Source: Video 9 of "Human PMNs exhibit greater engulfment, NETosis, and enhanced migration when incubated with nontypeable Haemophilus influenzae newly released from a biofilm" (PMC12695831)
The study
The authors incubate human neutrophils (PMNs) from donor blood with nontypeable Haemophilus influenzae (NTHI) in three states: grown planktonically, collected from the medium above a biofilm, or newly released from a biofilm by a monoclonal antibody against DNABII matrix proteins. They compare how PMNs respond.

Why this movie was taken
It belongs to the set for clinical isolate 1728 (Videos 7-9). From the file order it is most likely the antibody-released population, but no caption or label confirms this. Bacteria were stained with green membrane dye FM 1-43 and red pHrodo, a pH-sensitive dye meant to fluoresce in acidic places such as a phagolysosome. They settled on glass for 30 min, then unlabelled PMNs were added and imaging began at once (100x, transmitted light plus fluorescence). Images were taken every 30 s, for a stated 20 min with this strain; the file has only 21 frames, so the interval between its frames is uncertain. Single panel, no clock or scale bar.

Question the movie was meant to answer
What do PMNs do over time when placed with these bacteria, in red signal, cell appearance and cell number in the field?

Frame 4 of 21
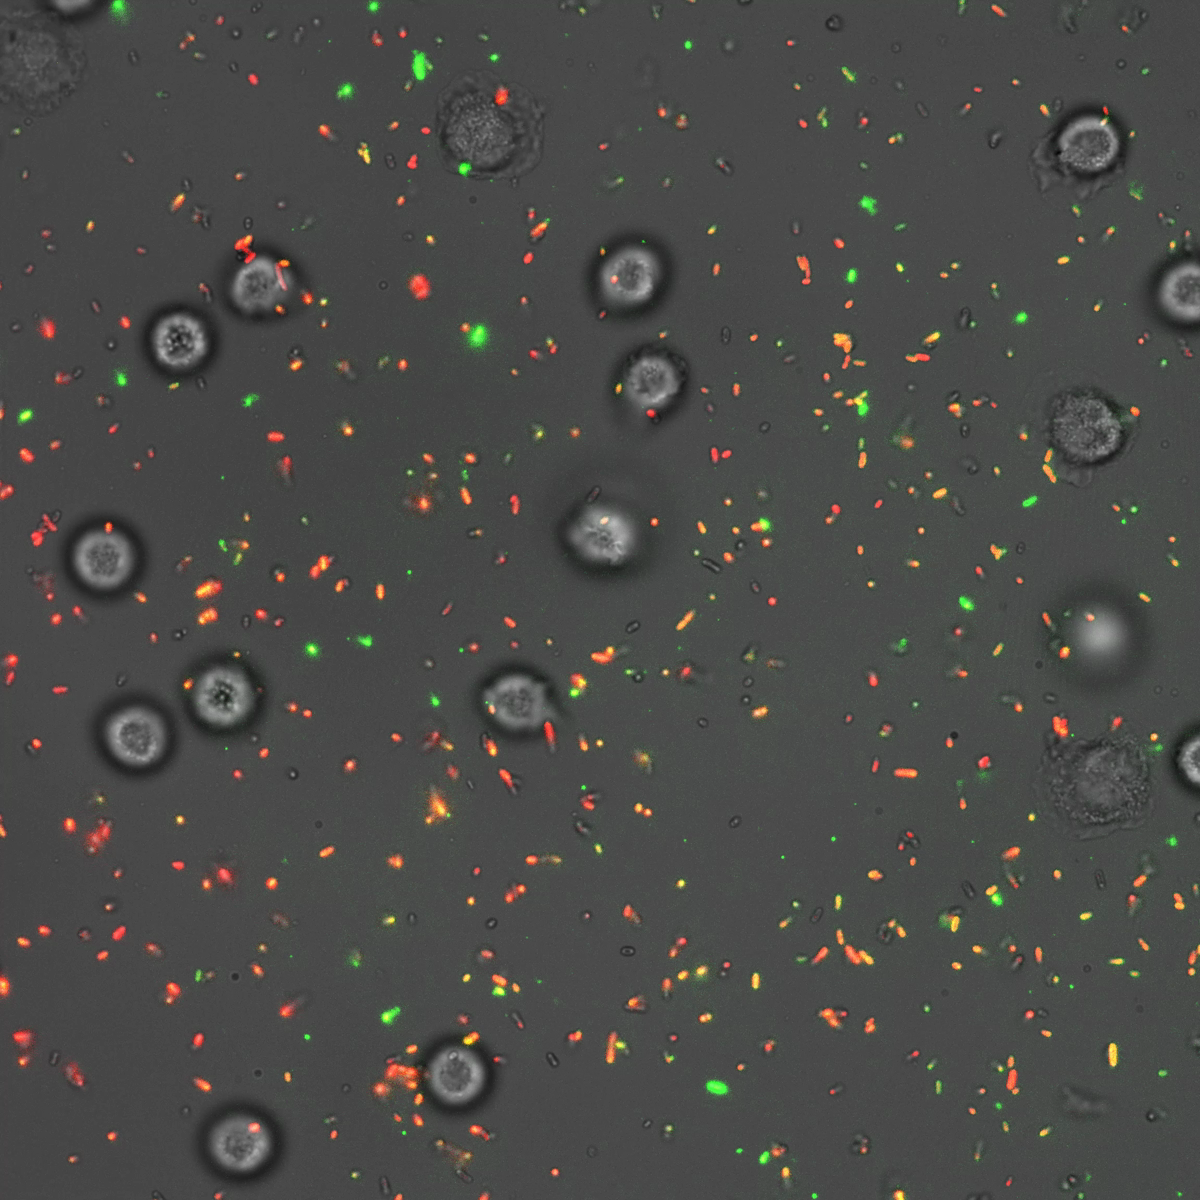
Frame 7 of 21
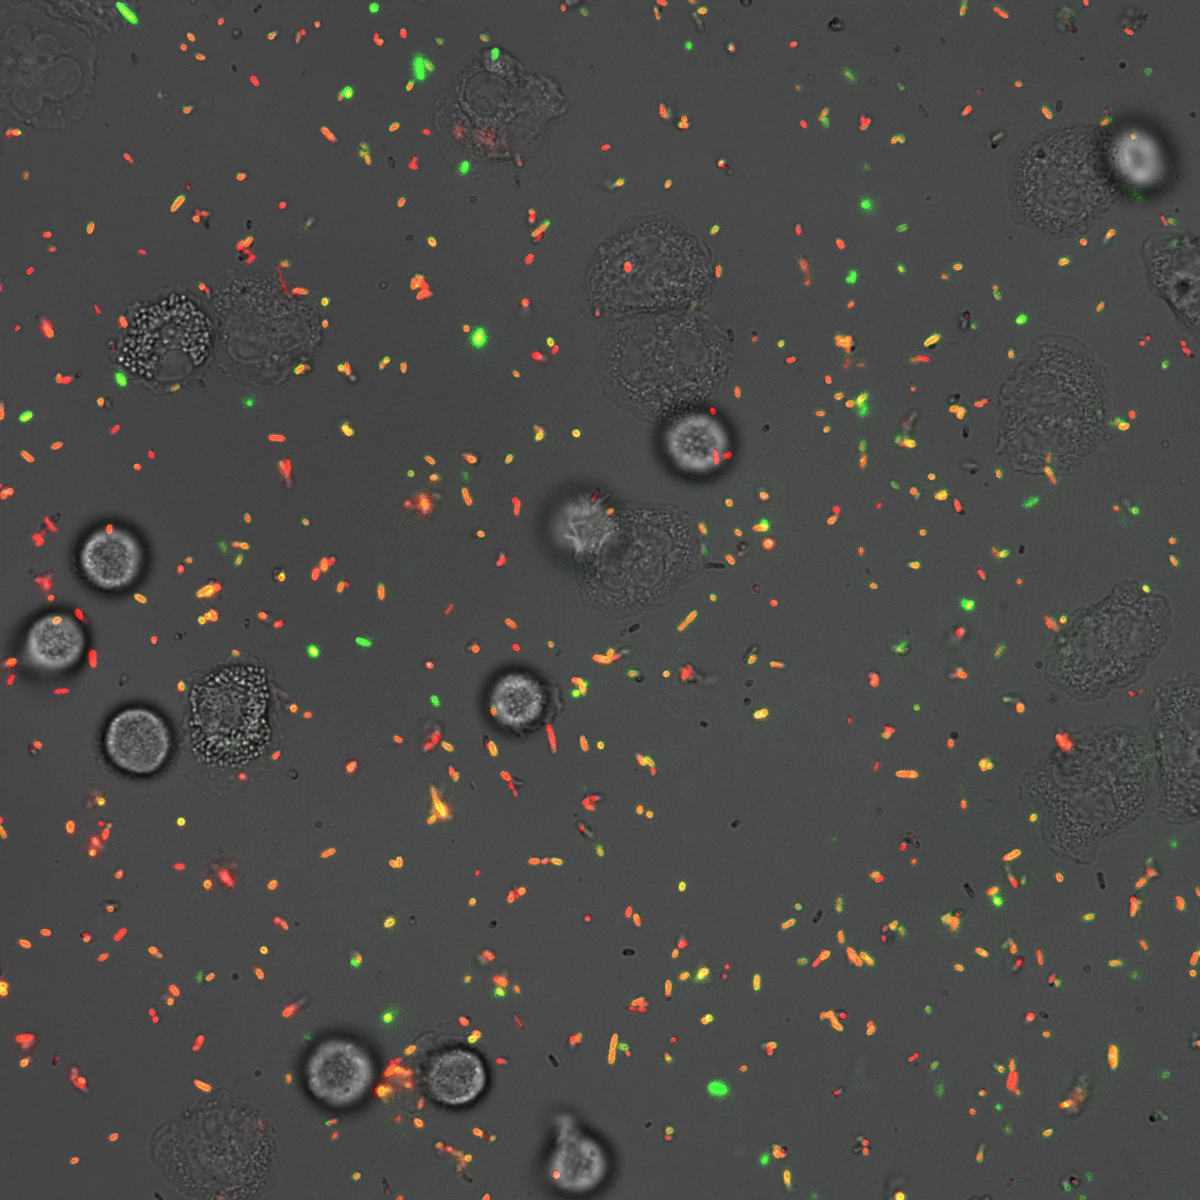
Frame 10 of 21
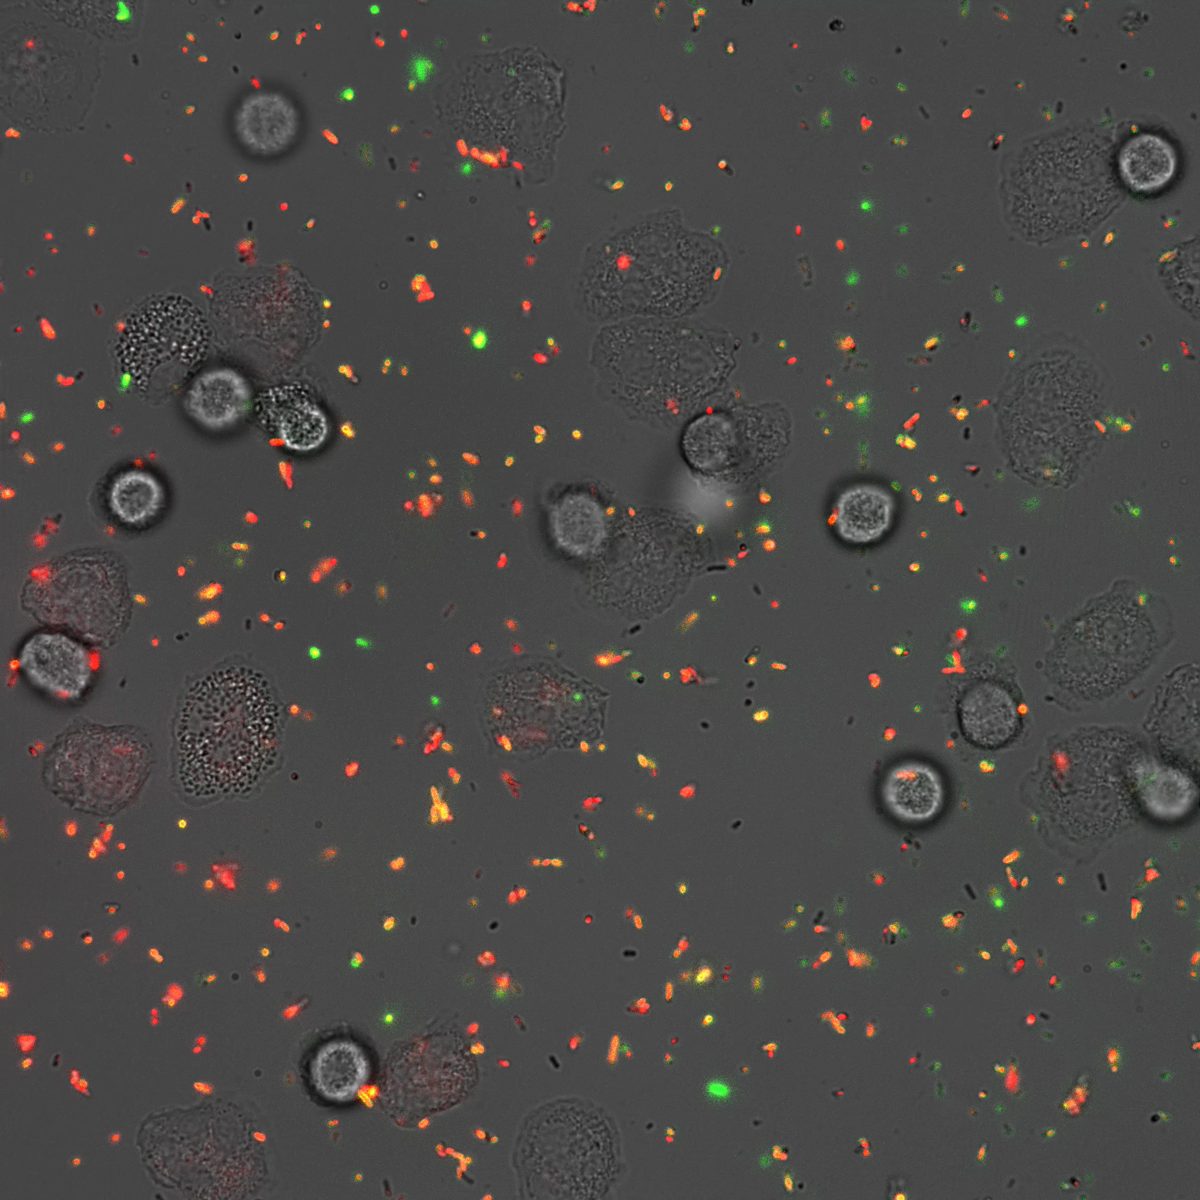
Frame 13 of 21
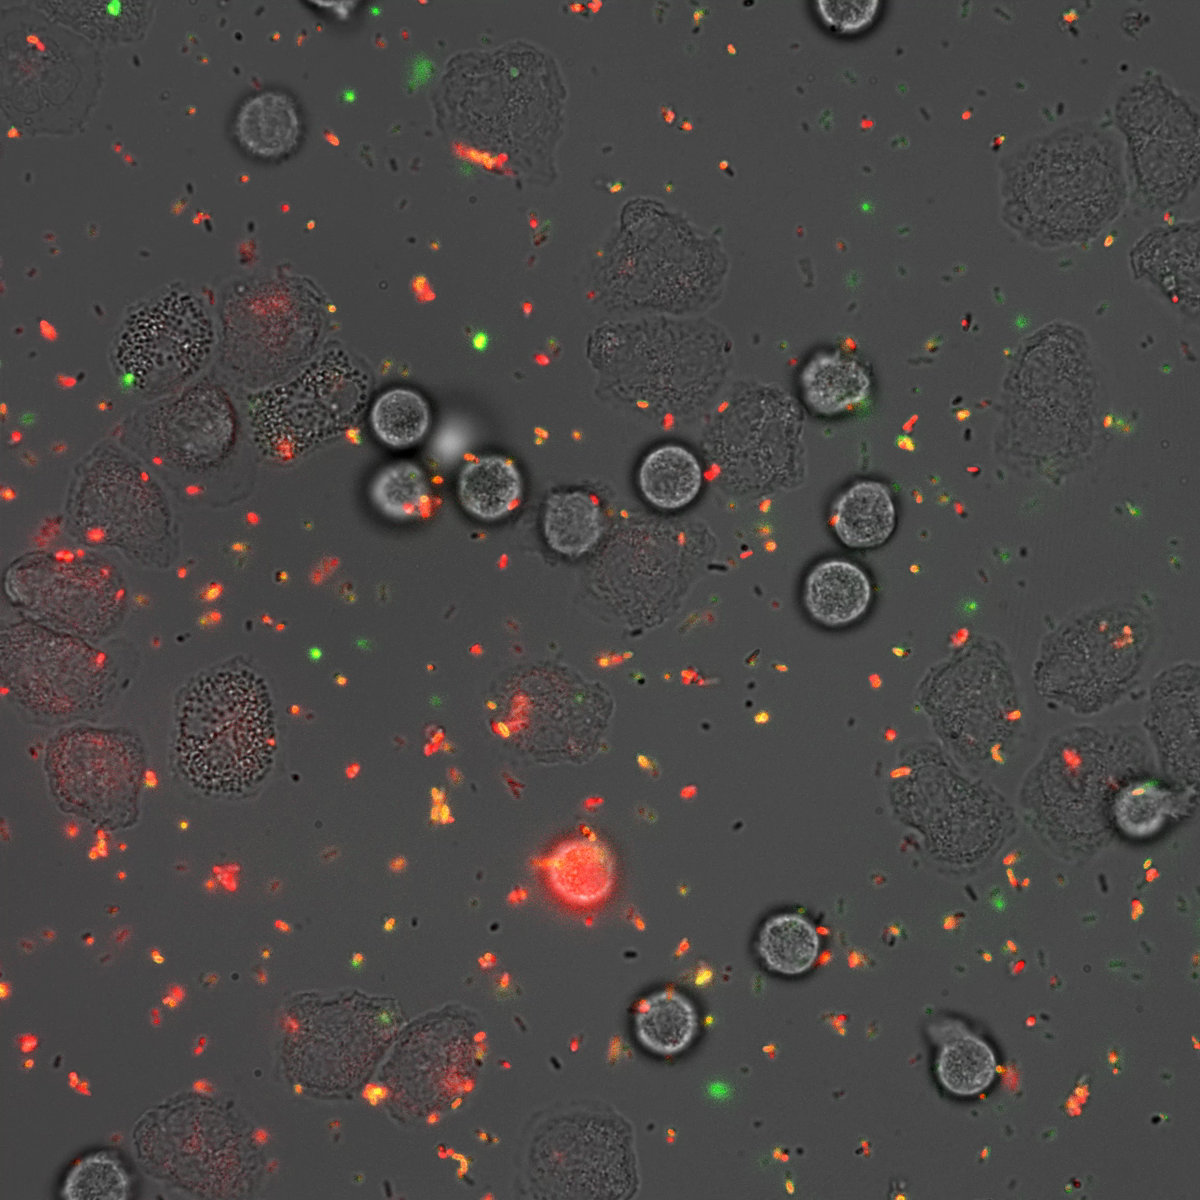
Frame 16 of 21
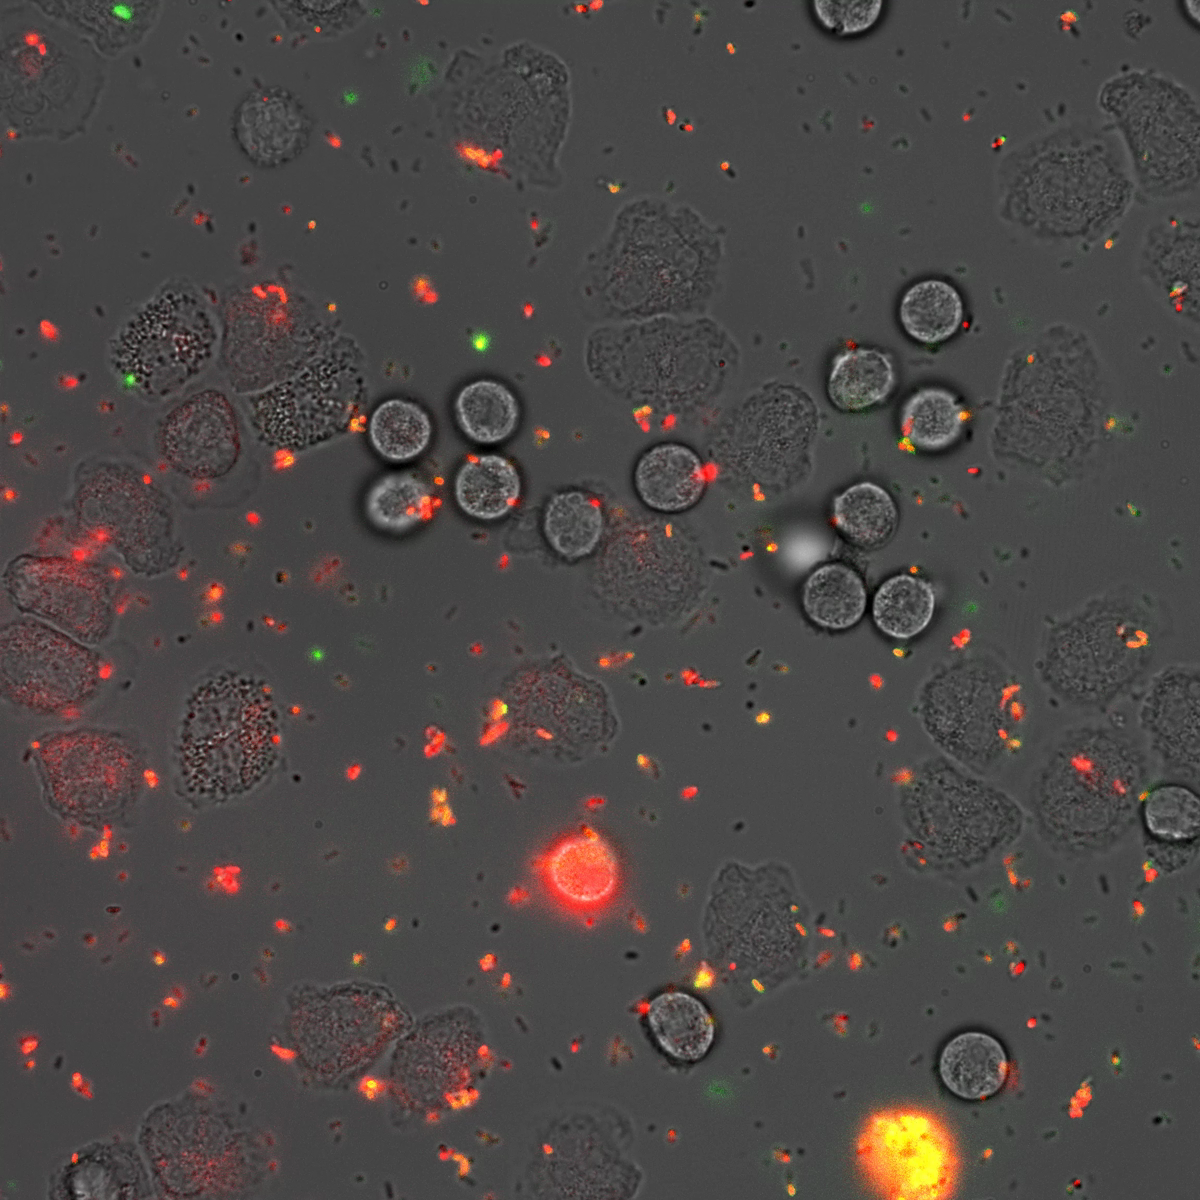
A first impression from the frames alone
Spread neutrophils sweep rods across the cell: sharp at one margin, blurred in transit, sharp again at another margin. Seen: the long rod at this cell's margin is sharp to frame 8, is largely covered in frame 9 and gives way to diffuse red patches in frames 10-12. Rod outlines reappear near the opposite margin in frames 13-16. Free rods nearby stay in place, and many are still sharp while the swept material is blurred. Inference: the material leaves the glass plane during transit, so it probably rides over the thicker cell body on the dorsal surface or sits inside it; transport beneath the cell is less likely. This resembles capping of surface-bound ligand by cortical actin flow. If these bacteria carry released-biofilm antibody, clustered Fc or complement receptors could drive it. Cell-wide gathering before or instead of engulfment would change how cell-associated red signal is scored.

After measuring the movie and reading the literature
Some neutrophils carry stuck bacteria to one edge
In about 6 of about 14 flattened neutrophils examined by eye in one movie, bacteria picked up from the glass collected at one part of the cell's edge, and a bright-blurred-bright passage across a cell was measured for one rod there and for one clump, plus a less certain second, in another movie.

When neutrophils flatten among bacteria stuck to glass, some bacteria under or beside them lose their place, become diffuse and later form a pile at one part of the cell's edge. By eye this holds for 6 of about 14 spread cells in close-ups of Video 9, an unblinded, non-random count. The full passage was measured for one rod there, and in Video 1 for one clump securely and another less securely.

What could not be tested comes first. There is no z-stack, outside-only stain or inhibitor, so whether the bacteria ride on the surface or lie inside, and what moves them, is unknown.

In cell A a long rod is half gone by frame 9, red patches drift left and rods stand at the left by frames 13-16. The red centroid moves about 50 px while the field drifts about 0.3 px per frame. A single rod falls from peak 174 to 26 and recovers to 152 and then 176 as it travels left.

Several measurements cut against the first reading. The focal plane drifts strongly. When that rod dimmed, 35% of nearby glass rods were dim too, and its neighbour also faded. The rod regained brightness but not width (area 63 to 142 px). Two rods at the final edge were there already, and cell B gathers its rods near where they began, not opposite.

Video 1 answers the focus objection best. Its glass bacteria change little (median peak 173 to 157), yet a clump drops from 174 to 24 and returns to 132 about 57 px away. Close-ups of Videos 8 and 3 showed none in about 5 and 4 cells.

Surface transport is my best explanation at about 55%: the swept rods appear above the glass and some piles keep green signal at or beyond the body edge. Movement inside the cell stands at about 30%, because red flux rises in cell A and in the tracked rod, as acidification would give. Antibody drive is open: Video 1 is planktonic only by file order and low red.

I found no mention in the source passages searched or in Figure 1 and Supplementary Figure 1. Figure 3A, a related timelapse, was not opened because the call allowance was spent. Rearward carriage of bound particles is known, as in beads on fibroblasts. What is left as new is the setting, in small numbers.

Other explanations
1. Engulfed bacteria moved inside the cell, about 30%. For: phagocytosis is expected; red flux rises. Against: piles at or beyond the body edge, green or yellow kept in some.
2. Focus drift alone, about 5% as the whole cause. For: strong drift, 35% of neighbours dim at frame 13, a neighbour fading too. Against: lateral displacement and the same cycle in Video 1 at nearly steady focus. It does shape the late re-sharpening.
3. Different bacteria already there, about 5% overall and partly true in cell A. Against: the rod followed frame by frame and the Video 1 clump.
4. Cell sliding over stationary rods, or transport beneath the cell, about 5%. Against: material moves about 50 px while free rods stay.
5. Antibody/Fc-driven capping is a sub-question of surface transport: open. Video 1 argues against a requirement only if it is planktonic, which rests on file order and low red; Videos 8 and 3 show nothing clear in either direction.

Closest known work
Nearest opened: PMC5299216 (passages). Beads attached to the lamellipodium edge of fibroblasts move rearward with actin flow; its introduction says small objects bound near the cell edge are carried on the surface toward the nucleus. Same: directional transport of a bound object. Differs: cell type, bead and inhibitor tests. Left as new: only the setting, glass-adherent NTHI gathered at one margin by spread human neutrophils, in the small counts given.
Abstract only: PMC2671458 (flotillin domains gather in the neutrophil uropod), PMC2518865 (virus-like particles carried along HeLa protrusions), PMC12849310 (particles on detached Dictyostelium do not move although cortex flows), PMC3716708 (phagocytosis of staphylococci stuck to glass; whether sweeping is described is unchecked). Capping of cross-linked ligand on leukocytes is established knowledge.

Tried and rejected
Lateral drift as cause: rejected. Flux conservation as proof of identity: failed, blurred flux is lost. Peak/flux as a focus measure: uninformative for Video 1 clumps (5.4 to 5.5 to 6.7) and, for the single rod, against a return to original sharpness (12.4 to 5.7). Late sharpness as return to the glass: rejected because of focus drift. Search for the sweep in Videos 3 and 8: none clear; weak negative for Video 8, which is out of focus early. Claim that antibody is not needed: withdrawn to open. Physical speed: not computed, pixel size not given. A check failed on an import.

